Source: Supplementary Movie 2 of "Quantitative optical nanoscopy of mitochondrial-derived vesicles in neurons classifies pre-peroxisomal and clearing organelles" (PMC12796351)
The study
The authors use STED nanoscopy, which resolves detail below the limit of confocal microscopy, to measure the shape, size and content of mitochondria and of small mitochondria-related structures in cultured rat hippocampal neurons.

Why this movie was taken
It is part of the basic description of mitochondrial shape and dynamics in living neurons; no drug treatment or genetic perturbation is mentioned for it. One colour channel is shown, on a black-red-yellow-white intensity scale (brighter means more signal). The label marks the mitochondrial outer membrane: the C-terminal targeting peptide of OMP25 fused to a self-labelling tag (Halo or SNAP; which one is not stated for this movie) carrying a cell-permeable dye. The inside of the mitochondrion and other organelles are not labelled. Single panel, 11 time points, 30 s apart, clock in min:s from 00:00 to 05:00. Images were smoothed with a Gaussian filter. Scale bar 0.5 µm.

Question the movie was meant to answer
How do the shape and outline of the mitochondrial outer membrane, and any small labelled structures near it, change over a few minutes?

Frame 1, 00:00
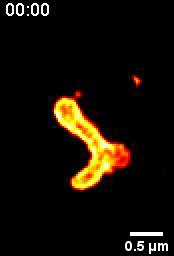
A single mitochondrion in a living hippocampal neuron is being followed through its outer membrane, the boundary where the organelle meets the cytosol, ER and cytoskeleton. The OMP25 tail anchors the dye-carrying tag in that membrane, so the labelled rim traces the organelle's edge while the unlabelled matrix leaves a dimmer core. In neurons generally, motors on microtubules pull mitochondria, Drp1 divides them, mitofusins fuse their outer membranes, and small vesicles or thin tubules can leave them. The movie asks how much this membrane remodels within five unperturbed minutes.

At the start the mitochondrion is a short, bent organelle with three parts: an arm about 1 µm long ending in a swollen tip, a shorter arm, and a blunt lobe at the bend between them. Both arms have a continuous rim and no constriction tight enough to suggest imminent division. The lobe is dimmer, probably because it lies partly out of focus or carries less label; it could be a budding branch or a second mitochondrion pressed against the first.

Two small labelled bodies lie nearby, one roughly 100 nm across almost touching the swollen tip, the other about 1 µm away. They may be mitochondria-derived vesicles, ends of thin tubules or mislocalised tag; one frame cannot show their origin.

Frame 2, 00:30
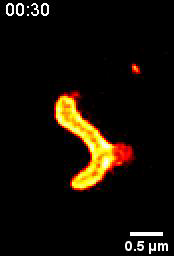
The mitochondrion holds its place and overall shape while its membrane relaxes locally: the swollen tip narrows from about 0.38 to 0.34 µm, making the long arm a little more even in width. The rim stays continuous, so this is reshaping without division. Matrix and membrane may have shifted along the arm, though a slight tilt or focus change could also narrow the outline.

The small body beside the tip now meets the outer membrane through a faint bridge. It may be docking, or be joined by a thin tubule that was too dim to see before; contact alone does not show fusion or budding. The distant body has moved about 0.2 µm, far less than sustained motor transport would usually give in 30 s, so it is probably diffusing, tethered or moving intermittently.

The lobe dims and extends slightly outward while the arms stay bright, which argues against uniform bleaching. Its sharper intensity step at the bend modestly favours a separate, overlapping organelle, but a branch tilting out of focus remains possible.

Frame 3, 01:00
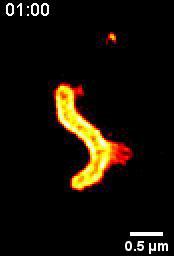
The mitochondrion is lengthening at one end: the long arm's tip advances about 0.15 to 0.2 µm and narrows slightly to about 0.3 µm, while the bend and short arm stay nearly in place. Growth with thinning suggests that existing membrane and matrix are being drawn out, probably by a microtubule motor or ER contact pulling the tip against an anchored remainder. Relaxation of the earlier swelling is another explanation. The rim remains continuous, without a division constriction.

The small body keeps its link to the outer membrane as the tip advances past it, and now projects about 0.15 µm from the arm's side. This favours a tether or short membrane protrusion over chance contact, but does not show whether it is budding or docking.

The distant body, if it is the same one, has moved about 0.6 µm, making a tight tether less likely; diffusion or a brief motor run would suffice. The lobe now tapers and grades into the bend, weakening the earlier case for a separate organelle.

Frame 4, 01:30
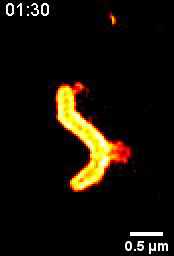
The mitochondrion stops lengthening: the long arm's tip stays within about 20 nm of its last position and the short arm also holds still. Because the tip neither advances nor recoils, the earlier extension was a brief step, fitting a short motor pull followed by anchoring, or a completed shape relaxation, better than continuous transport. The rim shows no division constriction.

The small body stays linked to the outer membrane and reshapes, shifting slightly tipward and forming a faint hook that reaches about 0.2 µm from the arm. Persistent attachment over three frames, together with this change of shape, favours a flexible membrane protrusion or tethered vesicle. It has not visibly detached, and fusion is not shown.

The distant body moves about 0.25 µm farther away and looks narrower and elongated, perhaps a short tubule, though movement during scanning could distort so small an object. The lobe becomes blunter, while a brighter neck joins it to the bend; this modestly favours a branch, but overlap remains possible.

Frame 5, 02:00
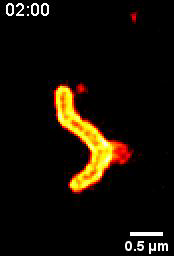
The small body beside the long arm's tip has parted from the outer membrane. The bridge and hook are gone, leaving a compact, dim spot about 0.12 to 0.15 µm across, with a gap of roughly 60 to 90 nm from the rim. Signal in the former neck drops from about two thirds of the body's own brightness to under a third, while the arm dims only by about a tenth, so general dimming is unlikely to have hidden a neck like the earlier one. A side protrusion that projected, bent and then lost its neck is the order expected when a mitochondria-derived vesicle pinches off, and scission is now the leading reading. In COS-7 cells about a fifth of pulled-out mitochondrial tubules end by disconnecting rather than retracting (PMC10998583). A docked vesicle letting go, or a much thinner tether, remains possible. The body's centre has moved only about 40 nm, so it has not been carried off.

The mitochondrion itself barely moves and shows no division constriction. Its slight dimming could be bleaching or defocus. At the bend, a bright rim now crosses the base of the broader lobe and the bright neck has faded, weakening the previous note's case for a branch and again allowing an overlapping organelle. The distant body shifts about 0.3 µm, still without sustained transport.

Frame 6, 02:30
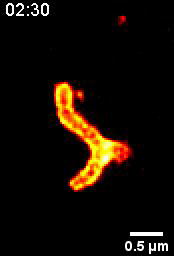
The lobe at the bend now looks more like a third arm of the same mitochondrion: its outer membrane runs smoothly on from the long arm, and it shows a rim around a dimmer core. The rim that crossed its base at 02:00 has given way to a broad bright junction, although both other arms have dimmed, so bleaching cannot explain the change. A branch tilting into focus, or outer-membrane fusion with a neighbour, would produce this. Tightly overlapping membranes would too, and without a matrix label fusion remains unproven.

The small body drifts back toward the outer membrane, to within roughly 45 nm of the rim and about 0.1 µm farther back along the arm, while the tip advances only about 40 nm. The faint signal between them is much weaker, relative to the body, than the neck at 01:00 and 01:30, and blurred edges this close would overlap to give most of it. This is therefore a near approach or brief contact rather than a clear return of the neck, and it does not undo the separation, though a thin tether remains possible. The body also brightens while the arms dim, so it probably lies at a different depth. The distant body shifts about 0.2 µm, partly reversing its course, which favours diffusion or intermittent movement over directed transport.

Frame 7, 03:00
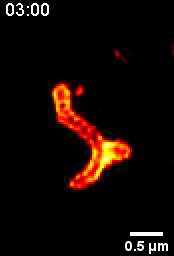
The outer membrane at the bend again looks like two organelles pressed together rather than one three-armed mitochondrion. The dim core now runs unbroken from the long arm into the short arm, with a bright band separating it from the lobe, as two stacked membranes would give. The lobe's rim has become clearer while the long arm has dimmed. Tail-anchored proteins probably spread through a continuous membrane within seconds, so this divergence reflects either separate membranes or different focal depths. This weakens the previous note's third-arm reading, but a tilted branch remains possible.

The long arm's shaft straightens and its corner sharpens, while the tip shifts only about 40 nm, suggesting local bending without net transport. The small body moves away again and sits about 70 to 100 nm from the rim, with no visible neck, so its approach at 02:30 was brief; a separate body that occasionally nears the membrane, or one on a faint slack tether, would do this. A dim, elongated body about 0.5 µm nearer the mitochondrion may be the distant one, but another signal at the field's edge makes its identity uncertain.

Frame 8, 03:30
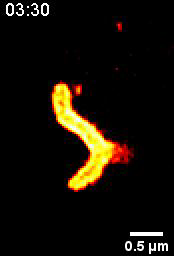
The two arms and the lobe now behave as if they lie at different depths. Both arms brighten strongly along their whole length, while the lobe dims without retracting, and the intensity drops sharply at its base. Labelled membrane cannot be made or redistributed this way in 30 s, so the arms have probably moved into focus as the lobe moved out. The abrupt step favours a separate organelle pressed against the bend, since a tilting branch should fade more gradually, but it does not rule out a branch. Because the arms recover fully, their dimming from 02:00 to 03:00 was probably mostly focal drift, not bleaching.

The mitochondrion otherwise holds its length and position, its long arm's corner rounding slightly, with no division constriction. The small body stays within about 50 to 80 nm of the rim, still without a visible neck. Because the adjacent arm is now brighter, an undetected tether is somewhat less likely, though a very thin one could persist. The distant body, if the same, lies about 0.45 µm farther away, again reversing direction.

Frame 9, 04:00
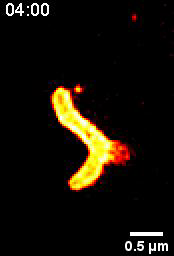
The long arm gives back a little of its earlier extension: its tip withdraws about 60 nm while the short arm's end stays put, and the arm's corner opens into a gentler curve. This small recoil would fit reduced pull on the tip or elastic relaxation of the membrane against its cytoskeletal anchors, though a slight tilt could also shorten the outline. No division constriction appears.

The small body stays within about 20 nm of its place as the tip retreats, and becomes rounder. It is therefore not rigidly carried by the tip; a slack tether, or anchoring to cytoskeleton or ER, fits better. No clear bridge is visible.

The lobe partly brightens, and the bright membrane at the bend now extends along both sides of its base around a dimmer centre. An open branch neck would look like this, so the 03:30 preference for a separate organelle weakens, although a focus change over stacked membranes could mimic it. The distant body, if the same, moves about 0.25 µm farther away.

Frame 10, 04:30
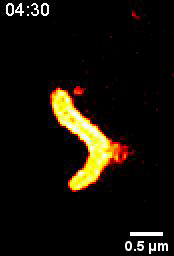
The mitochondrion is close to mechanical rest: the short arm's end stays put, and the long arm's tip retreats only another 30 to 40 nm or so. The slight recoil noted at 04:00 has not grown into retraction, so the anchors holding both arms probably still bear the load. Neither arm shows a division constriction.

The small body dims clearly beside an arm that stays bright, so uniform bleaching or whole-field defocus cannot explain it. It has probably shifted in depth on its own, as a free or loosely tethered vesicle could. It stays within about 30 nm of its place and no bridge is visible.

The lobe narrows and becomes patchy, with a small dark core near its outer end. At its base, the paired bright edges have given way to one wedge, weakening the 04:00 open-neck reading; branch or overlapping organelle remains unresolved. The distant body moves only about 50 nm and appears hooked, suggesting a pause after its earlier jumps, though motion during scanning could create that shape.

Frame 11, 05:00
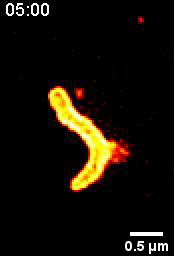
The mitochondrion ends the five minutes undivided, its long arm still flexing gently. The tip moves outward by about 30 to 40 nm, undoing part of the recent withdrawal, while the arm narrows and takes on a slight S-bend. Small reversals like this fit fluctuating cytoskeletal or ER forces on an anchored organelle better than the start of retraction or transport. The rim stands out more clearly from a dimmer core in both arms, probably through a small focus change, and the shallow waist below the tip is too broad to suggest division.

The small body shifts about 40 nm and becomes rounder, while its gap from the outer membrane widens to roughly 80 to 110 nm, with almost no signal between them. It ends as a separate structure, as expected of a vesicle pinched off from the protrusion seen until 01:30, though it still hovers close by, so a loose hold on ER or cytoskeleton is plausible. How the protrusion began, and whether the body contains matrix, remains unknown. The distant body moves about 0.1 µm and loses its hook, so that shape was transient or a scanning effect.

The lobe frays and its dark core disappears, leaving branch or overlapping organelle unresolved.

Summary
The outer membrane separates a mitochondrion from the cytosol and links it to the cytoskeleton and ER. Here, one short, bent mitochondrion stays undivided for five minutes, remodels mainly at one end, and carries a small side protrusion there that parts from it. From 00:00 to 01:00 its swollen tip narrows from about 0.4 to 0.3 µm and the long arm extends by nearly 0.2 µm. The bend and short arm hardly move, so this is local reshaping rather than transport, probably by motor or ER pull or relaxation of the swelling. Small tip movements and gentle bending follow until 05:00.

A body about 100 nm across is joined to the outer membrane beside this tip from 00:30 to 01:30, projecting and bending into a hook. By 02:00 the neck is gone. The body comes close again at 02:30 without a clear neck, then stays separate. A second body, if always the same one, travels about 1 µm by 01:30, then moves irregularly. The lobe at the bend keeps its position while its brightness and outline change; it may be a branch or another organelle. Dimming of the arms at 02:00–03:00 reverses by 03:30, fitting focal drift better than bleaching.

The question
The movie answers much of this. Between 00:00 and 01:30 the outer membrane changes from a bulb-ended arm to a longer, more even one, then flexes slightly through 05:00 while the short arm stays nearly fixed. No division is visible. The small body goes from attached side protrusion (01:00, 01:30) to separate spot (02:00, 05:00), which fits formation of a mitochondria-derived vesicle best. The start of the protrusion is not shown, because a body was already present at 00:00, and 30 s intervals miss the scission itself. A docked vesicle letting go, or a very thin tether, is less likely but not excluded. The lobe's identity stays unresolved. One mitochondrion cannot show how common this is.

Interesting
First, the separated body seems held in the cell. It stays within about 0.13 µm throughout, and the late widening of the gap arises mainly because the arm swings away. A freely diffusing vesicle this small should wander farther. In the study's two-colour recording, a similar body sits beside an ER tubule and repeatedly nears and leaves its mitochondrion, so ER anchoring is moderately likely here. Test: faster two-colour STED with ER or microtubule labels, plus an inner-membrane or matrix marker for its contents.

Second, the neck is lost just after the tip has lengthened, and pulling force promotes tubule scission in COS-7 cells (PMC10998583). A link here is a guess with low confidence. The tip also loses its swelling as the arm lengthens, perhaps redistributing existing membrane and matrix, though tilt could contribute. Test: 3D volume measurement with a matrix label, with and without acute microtubule depolymerisation, counting protrusions and releases.

Third, the lobe stays at the bend throughout, suggesting either a branch or a lasting contact between mitochondria. Confidence in its persistence is high, in either identity low. Test: 3D STED, then photoactivation of a matrix protein in one arm to see whether it enters the lobe.

